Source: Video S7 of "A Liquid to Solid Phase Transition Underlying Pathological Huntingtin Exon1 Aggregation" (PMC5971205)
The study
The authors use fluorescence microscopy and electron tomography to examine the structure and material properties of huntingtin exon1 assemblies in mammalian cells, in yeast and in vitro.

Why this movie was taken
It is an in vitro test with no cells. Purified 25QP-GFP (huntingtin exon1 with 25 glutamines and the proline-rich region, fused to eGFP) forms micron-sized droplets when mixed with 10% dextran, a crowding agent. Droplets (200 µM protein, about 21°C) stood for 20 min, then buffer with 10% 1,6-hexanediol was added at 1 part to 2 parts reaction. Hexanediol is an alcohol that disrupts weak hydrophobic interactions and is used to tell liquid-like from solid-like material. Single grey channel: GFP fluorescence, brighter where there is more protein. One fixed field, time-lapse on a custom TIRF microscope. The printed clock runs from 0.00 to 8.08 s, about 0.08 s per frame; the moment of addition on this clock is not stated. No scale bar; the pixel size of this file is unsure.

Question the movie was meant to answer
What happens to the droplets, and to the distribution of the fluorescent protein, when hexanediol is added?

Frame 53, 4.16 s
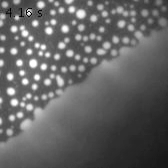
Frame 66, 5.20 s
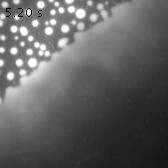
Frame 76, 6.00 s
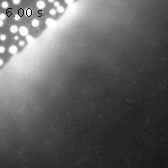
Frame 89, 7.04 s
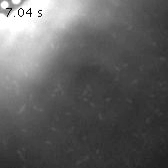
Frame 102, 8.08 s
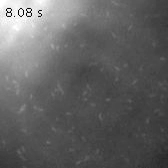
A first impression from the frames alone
Short fixed specks, some elongated or slightly curved, remain where droplets stood. Seen: many faint specks keep their places from about 6.4 to 8.08 s; several are rod-like or bent, and some sit in small groups. Earlier notes found them at former droplet positions about twice as often as chance. By 8.08 s a brighter compact spot also stands in the last-treated corner near a former droplet position. Inference: they could be short fibres that formed in the droplets during the 20 min wait, adsorbed protein, or remnants of the droplet rim on the glass. Rods and rim arcs make different predictions: fibres should be straight and randomly placed within a footprint, rim remnants curved and at its edge. Their growing visibility could come only from falling background and display rescaling.

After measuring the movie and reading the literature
Small solid fragments remain where protein droplets dissolved
When hexanediol dissolves the huntingtin droplets, small fixed specks, some of them rod-like, stay behind mainly where droplets stood; the source paper reports this itself and reads them as the first solid aggregates.

What cannot be tested comes first: there is no amyloid dye, GFP-only residue control, electron microscopy of the specks or raw intensity, and only one field. What the specks are made of, and whether they grow, stays open.

The observation itself holds. After hexanediol sweeps the field and the droplets spread into haze, small fixed bright pieces remain: 67 bright maxima against one dark. Their pattern is partly present by frame 61 and keeps its place. They belong to the droplets: 41 of 67 lie on footprints covering about a quarter of the area, and the link survives all 18 choices of detection and mask, with no shifted map doing as well. About 40% lie off the footprints.

Edge preference is real in direction but less secure. Of specks inside footprints 34 of 41 are in the outer pixel against 63% expected; over 18 settings the excess is always there but significant in nine. Droplet cores are at chance, not depleted. Nearly half the specks are elongated; 14 of 19 lie along the rim rather than across it, which is not significant (p = 0.064). Curvature is not resolved. So the reader's test of fibre against rim remnant is not decided by this file. The corner spot is one of four, all near former droplet edges.

The display is rescaled: the frame mean stays near 96-99 while surviving droplets brighten and saturate. The rise in speck amplitude is therefore not evidence of growth.

The best reading, inferred, is early solid protein formed in droplets during the 20 min wait and hidden by the bright liquid. Video S6 supports it: without hexanediol the droplets grow spikes and rings, and 62% of 92 sites lose their central peak, though 38% do not. Adsorption to the glass under droplets is the main rival; the BSA-treated dish and the small share of droplets with residues (29 of 118 against 18 by chance) argue against it without excluding it.

The source paper reports all of this. The Video S7 legend names elongated, likely early solid-like features; the Results place them at droplet edges, often as rings; Figure 7D shows the overlay and 7E a radial shift of 0.25 +/- 0.02 um in 20 droplets. Figures S6 and S7 add no residue control. hnRNPA1 droplets likewise form an amyloid-dye-positive rim. The finding is real and already published with this movie; it scores low as a discovery.

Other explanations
1) Protein adsorbed to glass under or at the contact line of droplets: about 14%. For: imaging is at the glass; footprint link and core at chance fit adsorption as well. Against: dish was BSA-treated; only 29 of 118 droplets carry a speck; some specks extend beyond footprints; long strands grow in Video S6. Not excluded.
2) Fibres formed in the seconds after dissolution, as sole cause: about 4%. For: speck amplitude rises after clearing; 40% off footprints. Against: pattern already correlates at r = 0.62 by frame 61; rescaling and falling haze raise visibility. Growth in addition cannot be tested.
3) Noise, compression or display: about 2%. Against: 67 bright to 1 dark maxima and footprint registration in 18 of 18 settings. Rescaling bears on when they are seen, not where.
4) Fibres against rim remnants, as the reader framed it: not decided here; orientation 14 of 19, p = 0.064, and curvature not resolved. Fig 7D shows both rings and strands, so they need not exclude each other.

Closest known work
PMC5971205 (source; opened, passages and figures): same movie, same observation, same interpretation, quantified in Fig 7E. Nothing new is left except a count of residue-bearing droplets (29 of 118, chance 18). PMC10533390 (opened, passages): hnRNPA1 low-complexity domain droplets form a Thioflavin T-positive rim before starburst fibrils grow; same edge principle with the amyloid dye missing here, different protein, no hexanediol front in the passages read. PMC11774873 (abstract only): alpha-synuclein fibrils accelerated at interfaces of PEG/dextran droplets.

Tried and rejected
Whole-droplet radial averaging found only a weak edge excess (0.0016 +/- 0.0014), not significant. Tangential orientation fell short (p = 0.064). Strict edge test was sensitive to mask size (9 of 18 settings). Fine texture between droplets before contact correlates only weakly with the final image (r = 0.13). Speck brightness over time was dropped because the file is rescaled and reference droplets saturate. My first draft called 25% a lower bound and the orientation consistent; both are withdrawn.

